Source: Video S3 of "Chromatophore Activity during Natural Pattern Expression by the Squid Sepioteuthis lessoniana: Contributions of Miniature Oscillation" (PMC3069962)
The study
The authors film the skin of living squid through a stereomicroscope and measure the size of individual black chromatophores over time while the animals spontaneously show body patterns. A chromatophore is a central pigment-containing cell surrounded by radial muscles, which are controlled by motor neurons in the brain; when the muscles contract, the pigment cell expands. Most recordings are from animals pinned through the mantle and fins after recovery from anaesthesia.

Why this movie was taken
It is a check on the pinned preparation. It shows the dorsal mantle surface of an intact adult squid that was neither anaesthetised nor fixed and could move in a small chamber (290 × 200 mm). Single view in colour, with no added dye or marker; the dark spots are chromatophores. The paper does not say what the green patches are. Stated field 9.7 × 13.3 mm; no scale bar or clock. Recordings in the study were made at 30 frames per second; the timing of this clip is not stated separately.

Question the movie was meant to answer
How does the size of individual chromatophores behave over time in an unpinned, unanaesthetised squid, and is it like that in pinned animals?

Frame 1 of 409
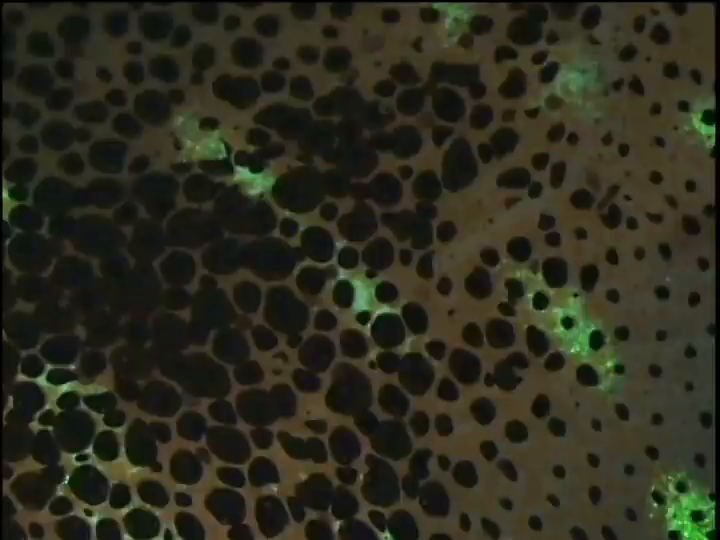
The skin of this squid's dorsal mantle works as a neurally driven display. Each dark spot is one black chromatophore: a pigment cell with an elastic pigment sac, ringed by radial muscles that motor neurons in the brain control directly. In cephalopods generally, contracting muscles stretch the sac into a thin disc within a fraction of a second, and elastic recoil shrinks it when they relax, so disc area gives an approximate readout of motor drive to each cell.

In this animal, neither anaesthetised nor pinned, the muscles are holding a graded pattern. Across one broad region the chromatophores are spread so wide that neighbours touch or overlap and darken the skin almost continuously; toward the far side they dwindle to small, well-separated dots. Large and small cells also sit side by side, which could reflect different drive, different motor units or cells of different age; a single frame cannot separate these. A few notched outlines may come from uneven radial pull or overlapping cells. The bright patches, with chromatophores dark against them, are probably reflecting iridophores, though the paper does not identify them.

The test is whether these sizes hold steady, fluctuate independently or change together over time, and whether pinned skin behaves likewise.

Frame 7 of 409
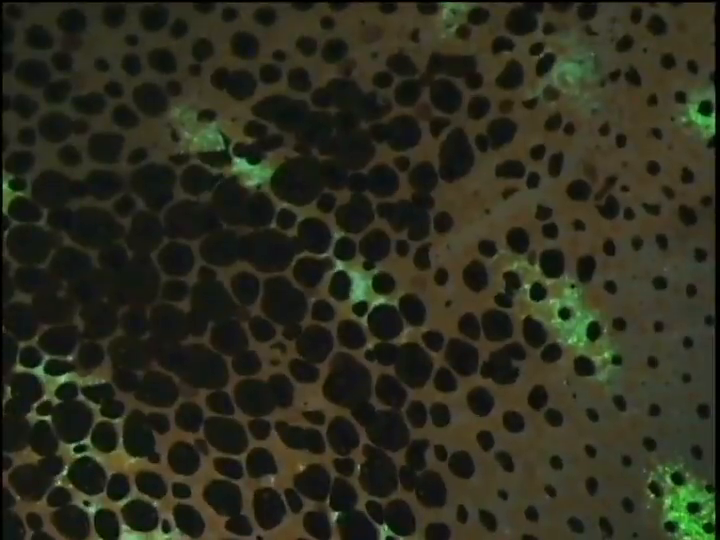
The motor drive holding this pattern seems to be easing slightly on the densely darkened side of the mantle, while most of the gradient stays in place. Several chromatophores there and toward the neighbouring edge occupy a little less area, so neighbours that were touching now show clearer skin between them. This would fit radial muscles relaxing slightly and the elastic sacs recoiling. The change is small, and a shift in skin tilt or focus could contribute.

Through the middle of the gradient, the large, small and notched cells keep almost the same sizes and outlines, and the small dots on the pale side remain small. If playback is real time, this covers about 0.2 s, so sustained muscle tone is probably holding these sacs open against recoil.

The whole sheet of skin, chromatophores and bright patches together, also slides a short way. That is movement of the unpinned body, not a response of individual chromatophores.

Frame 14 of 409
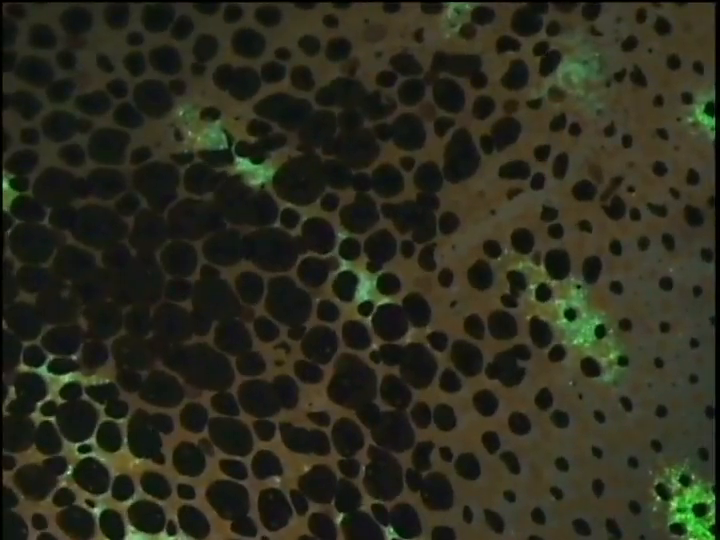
The radial muscles hold the overall gradient, but chromatophores outside the densest region are not still: they open and recoil within this short interval. Moderately expanded cells between the boundary and the far bright patch widen by about 14% in area over four to five frames, so that the notched cell and its neighbours crowd together, and by the current frame they have shrunk back to about their earlier size. If playback is real time, that is a rise and fall of roughly 0.1 s each, fast enough for a brief muscle contraction followed by elastic recoil.

On the other flank of the dark region, moderately spread cells that had narrowed are now about a fifth larger. The earlier easing there was therefore probably a reversible relaxation. Opposite movements in two regions at the same moment suggest separate motor drive to each, and fit poorly with a single tilt or change of focus.

The densest cells and large boundary cells change by only a few percent, so strong, steady tone probably holds them. Chromatophores and bright patches drift together as the unpinned body moves.

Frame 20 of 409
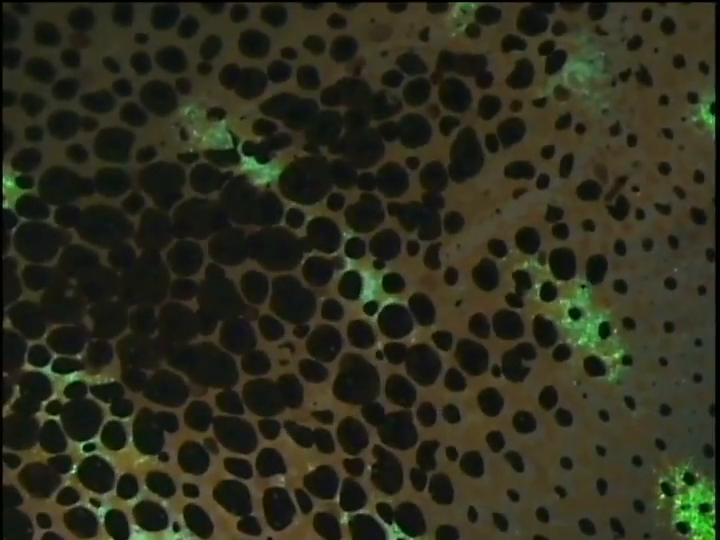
The radial muscles are probably beginning to relax along the dark-to-pale boundary, letting some expanded chromatophores recoil a little. About half of the larger boundary discs shrink over this interval, typically by only a few percent. Cells that were pressed together now have strips of clear skin between them, and a small cell touching the notched chromatophore now stands apart from it. The notch itself persists, so part of that outline came from an adjoining cell.

The retraction is uneven. Moderately spread cells on the far flank of the dark region lose about a tenth of their area, the densest cells lose only about 3%, and the outer pale dots shrink slightly on average. Meanwhile more of the moderately expanded cells near the far bright patch widen than shrink. Tilt or focus should affect neighbours alike, so these mixed directions favour muscle relaxation in some groups and renewed pull in others. Unequal motor drive is one possibility; differing muscle or sac mechanics is another. The whole skin also shifts slightly with the unpinned body.

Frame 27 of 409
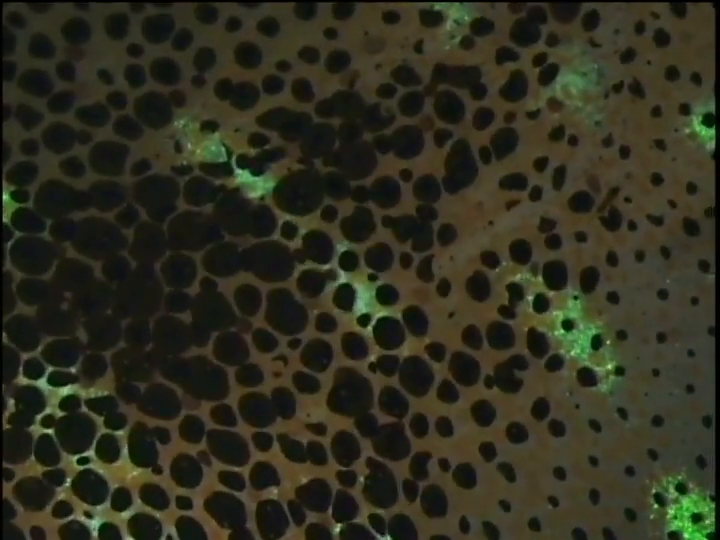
The radial muscles along the dark-to-pale boundary contract briefly together and then relax, and their pigment sacs recoil. Nearly nine in ten of the larger boundary discs widen over the first two to three frames, by about 9% in area, and almost all then shrink by about 17% in the next four. The small cell beside the notched chromatophore closes its gap to it, then stands clear again. If playback is real time, the rise takes about 0.1 s and the fall a little longer, so this is a small shared pulse of motor drive more than a steady decline.

Moderately expanded cells on the pale side follow the same course, and some of the outer dots widen by about a quarter before narrowing again. Cell centres and bright patches keep nearly the same spacing as the whole skin slides, so compression of the skin is an unlikely cause. That supports active control of disc size, but not independent control of each cell, since so many neighbours move together. The densest dark region remains largely merged, so most of the muscle tone holding the pattern persists.

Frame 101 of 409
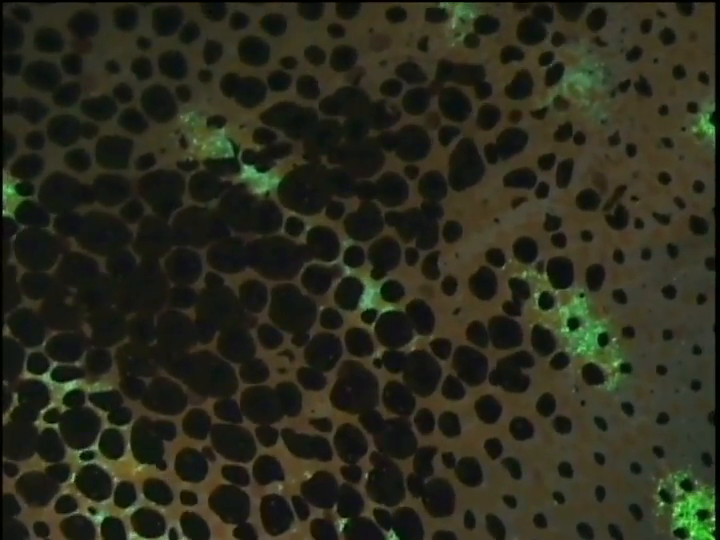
The radial muscles pull the pigment sacs open again, so the boundary chromatophores are fluctuating around a held level and not steadily retracting. From a low point just after the previous frame, the sacs spread in two pulses about eight frames apart, roughly 0.3 s if playback is real time. At the first peak the moderately expanded cells have about half as much area again as at the low point, and large boundary discs about a quarter more. The outer pale dots join in, gaining more than half their small area, and are small again within about half a second of the first peak. They therefore respond to the same drive although they carry little standing tone.

Boundary discs stay wide for longer, then show only a slight narrowing and rewidening before the current frame, where the small cell again touches the notched one. Many neighbours change in the same direction, which suggests shared motor drive.

Cell centres and bright patches keep nearly the same spacing, so skin stretch cannot easily explain the change. The skin sways back and forth about every 25 frames, perhaps with mantle ventilation, while the two pulses fall within one such sway. The dark-to-pale gradient persists for about 2.5 s, so the fluctuation rides on sustained, regionally different muscle tone.

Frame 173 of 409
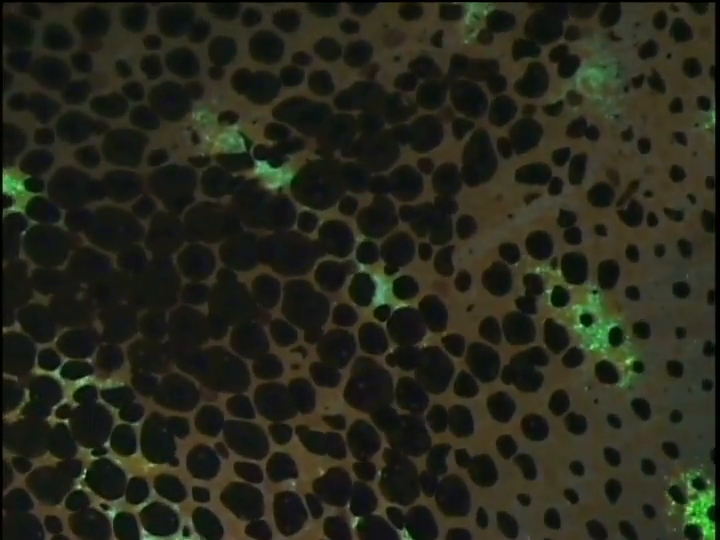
The radial muscles fire one strong shared pulse late in this interval, and the weakly expanded chromatophores on the pale side respond most. In about four frames, roughly 0.13 s if playback is real time, the outer dots grow to nearly three times their area, moderately expanded cells gain about a third and large boundary discs about a tenth. A sac that is already stretched wide has less room to open, so the same drive may simply move it less; stronger drive to the pale side would look similar.

Boundary discs peak first and the outer dots one to two frames later. That short delay could mean staggered motor commands or just the longer travel of small sacs. Boundary and intermediate discs recoil within about 0.2 s; the outer dots fall quickly too, but settle wider than before the pulse. A smaller dip and rise then bring the skin to the current frame, where most outer dots are still about half as large again as at the previous one.

Cell spacing changes by only about 1%, which argues against stretch. The dark-to-pale gradient and the notched outline persist, so pulses modulate an ongoing pattern without replacing it. They occur here without pinning or anaesthesia.

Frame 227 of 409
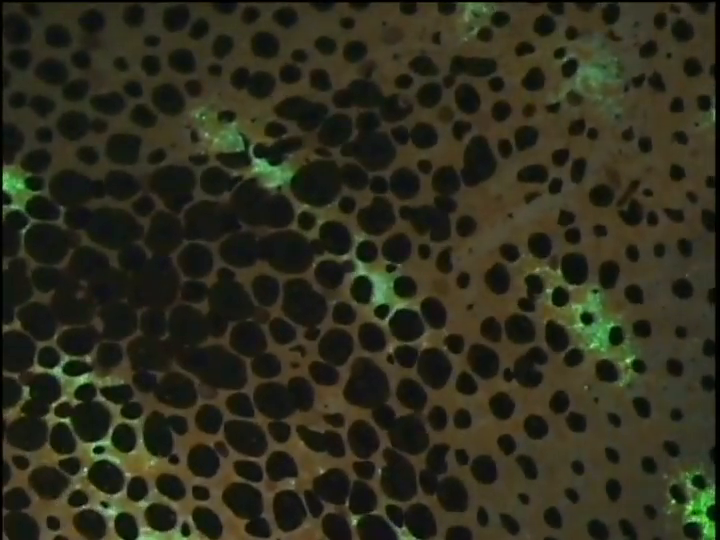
The radial muscles pulse the pigment sacs twice in quick succession, and the current frame catches the boundary cells relaxed afterwards. The two peaks are about six frames apart, roughly 0.2 s if playback is real time. Each spreads boundary and moderately expanded discs together, and the outer pale dots nearly double in area within about two frames on the first. After that peak the boundary discs lose about a fifth of their area in only two frames, then widen again. This abrupt fall implies that motor drive to many cells drops almost at once.

Boundary and moderately expanded discs are now about a quarter smaller than at the previous frame, the densest region has lost about a tenth, and pale skin shows between many once-merged cells. The small cell beside the notched one again stands apart. The outer pale dots do not share this low point: having come down more gradually from the second pulse, they are about as wide as at the previous frame. Groups of muscles are therefore opened by the same pulses but relax on different courses, through unequal drive or different sac mechanics.

Spacing between cells barely changes, so stretch is unlikely; common drive and electrical coupling between muscles cannot be separated here. The gradient survives each pulse.

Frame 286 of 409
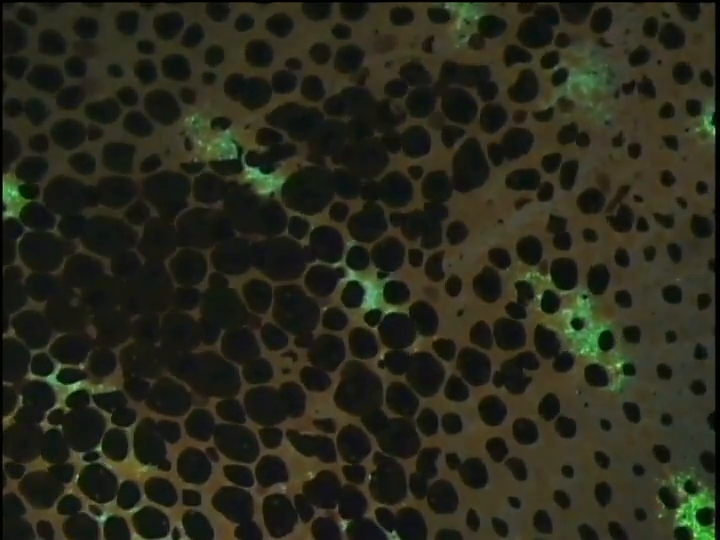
The radial muscles are pulling the sacs open again, so the relaxed state in the previous frame was a trough of the pulsing and not a lasting loss of tone. Discs along the dark-to-pale boundary are now about a quarter wider in area, the densest region has largely merged, and the small cell again meets the notched one.

Between the two frames the muscles first give a clear pulse, peaking about 0.4 s after the trough if playback is real time, which takes in boundary cells, moderately expanded cells and the outer pale dots. Drive then wanes over more than a second, with only small ripples: by the low point the outer dots have lost half their peak area and moderately expanded cells a third, while boundary discs lose only about an eighth. In the last two frames all three groups start to spread together, the outer dots fastest. They look little changed from the previous frame only because they have just been smaller.

Pulses thus come at irregular intervals, from about 0.2 s to well over a second. Shared drive probably reaches groups of muscles unequally, though different muscle or sac mechanics could contribute. Cell spacing stays almost constant as the body slides, and the underlying gradient is intact.

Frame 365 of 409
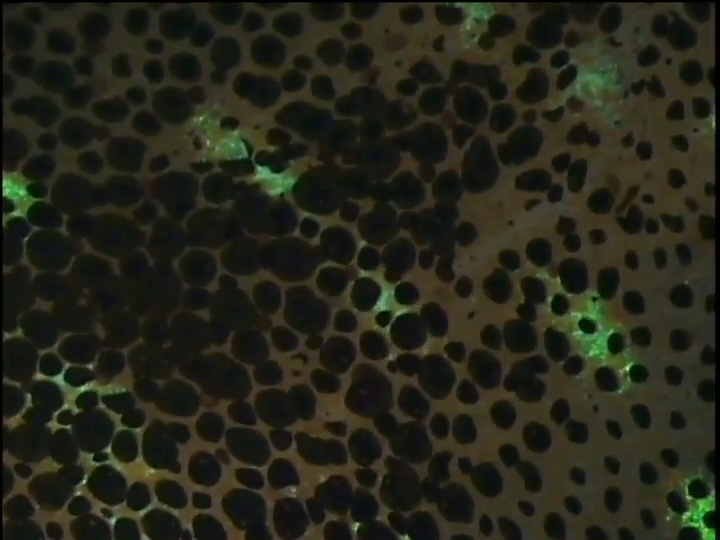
The radial muscles on the pale side are now held at a higher level of tone, with pulses on top. A sharp pulse first runs to its peak just after the previous frame, roughly doubling the outer dots before they recoil within about 0.1-0.2 s. A quiet stretch of about a second follows, in which boundary discs shrink to one of their smallest sizes. Then, over about half a second, the outer dots widen to nearly twice their area and do not go back: they stay large through several further pulses. Such a step suggests that motor neurons serving the pale side have been recruited or are firing faster.

At the current frame the outer dots have about a third more area than at the previous one, and some moderately expanded cells are wider. Boundary discs are slightly narrower and the densest cells about a tenth smaller, although that region stays largely merged, so the gradient is a little less steep.

The small cell inside the far bright patch shows the pulses clearly, widening in about three frames and recoiling over the next five or so; its last two peaks are about 0.6 s apart if playback is real time. Boundary cells join these pulses but peak one to two frames before the outer dots, so they are slightly ahead and not independent. Cell spacing persists.

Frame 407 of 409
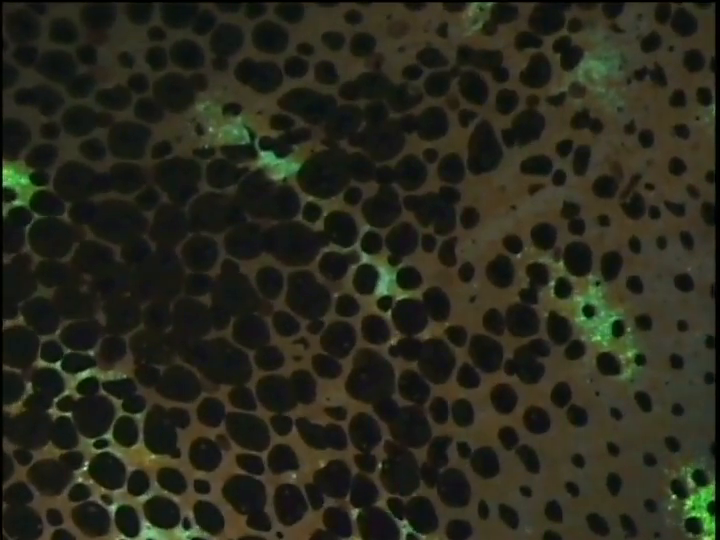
The radial muscles on the pale side have let their pigment sacs recoil, while those of the densest region still hold it largely merged. The outer dots have lost about a third of their area since the previous frame and moderately expanded cells about a tenth, whereas most large boundary discs have narrowed only slightly.

The recoil is not one smooth decline. After an initial fall, the outer dots pulse on their own while boundary discs hardly move. A strong shared pulse follows about 0.2 s later if playback is real time: boundary and moderately expanded cells spread first and touch, and the outer dots and the small cell inside the bright patch reach their peak two to three frames after. That small cell recoils in about five frames and then stays small, yet the outer dots as a group keep giving weaker pulses. Pale-side tone finally drops in the last few frames, with boundary discs narrowing at the same time; skipped frames there prevent timing the fall.

Drive is therefore partly shared: some pulses open all regions in quick sequence, others only the pale side, though differing muscle mechanics could contribute. Spacing stays nearly constant as the body slides. Sizes fluctuate around a lasting gradient without pinning or anaesthesia; the match to pinned squid must come from other recordings.

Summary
Motor neurons set the tension of the radial muscles around each elastic pigment sac, so disc area shows approximately how strongly each chromatophore is pulled. Throughout the clip (about 14 s if playback is 30 frames/s), the mantle keeps a dark-to-pale gradient, probably because muscle tone is held at different levels across the skin.

Brief pulses ride on this tone, even in the first second. The clearest peak near frames 44 and 52 (1.5 and 1.7 s), 157 (5.2 s), 213 and 220 (7.1 and 7.3 s), 239 (8.0 s), 288 (9.6 s) and then repeatedly from 333 to 384 (11.1–12.8 s). Rises take about 0.1 s, falls usually 0.1–0.3 s, and intervals are irregular. The response grows as the resting disc gets smaller: in the pulse at frame 157 the outer pale dots nearly triple in area, moderately expanded cells gain about a third and large boundary discs about a tenth. Boundary discs tend to peak one to two frames before the outer dots. From about frame 320 (10.7 s) until about frame 404, the pale side is also held wider between pulses.

Cell spacing stays nearly constant (area scale within about 1%) as the body sways, so skin stretch is an unlikely cause. Probably, contraction opens the sacs and recoil closes them; in other cephalopods, expansion is likewise faster than the passive recoil [PMC13345625].

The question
In an unpinned, unanaesthetised squid, chromatophore size is not constant: individual discs widen and shrink repeatedly around regionally different levels, by a few percent in the densest cells and up to threefold in small pale-side cells. Neighbours within a region fluctuate together (typical correlation about 0.4); outer pale dots and the densest cells hardly do (about 0.06). Pinning and anaesthesia are therefore not needed for these fluctuations.

The likeness to pinned animals is supported only in kind. In the study's two companion clips, probably of pinned squid although their captions do not say so, black chromatophores also pulse in partial synchrony, with peaks typically about 12 frames (0.4 s) apart, much like the pale-side cells here. Amplitude cannot be compared fairly, because those clips include the sudden onset of a pattern and show a smaller field. Matched patterns filmed in both preparations are needed.

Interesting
1. The skin sways about every 25 frames (0.8 s), possibly through mantle ventilation. Pulses of boundary and pale-side cells show no coherence with this sway beyond chance, and 14 pulse onsets scatter across its cycle, which favours separate rhythms (moderate confidence; the densest region is borderline and the clip is short). Test: longer tracking with mantle pressure recorded.

2. Pale-side chromatophores are recruited in steps: their typical area between pulses is about a fifth larger after the pulse at frame 157, and about three quarters larger than at first from frame 322 to 404, while boundary discs hardly change. Small sacs may be more sensitive to the same drive, or extra motor neurons may join (high confidence in the size change, low in the cause). Test: record from or stimulate chromatophore nerves while tracking both groups.

3. A faintly streaked strip on the pale side holds few large chromatophores and is bordered by angular or rod-shaped cells throughout. It might be healed skin whose cells or radial muscles are abnormally arranged (low confidence; a fold or natural variation is possible). Test: histology, muscle staining, and imaging of healing wounds.

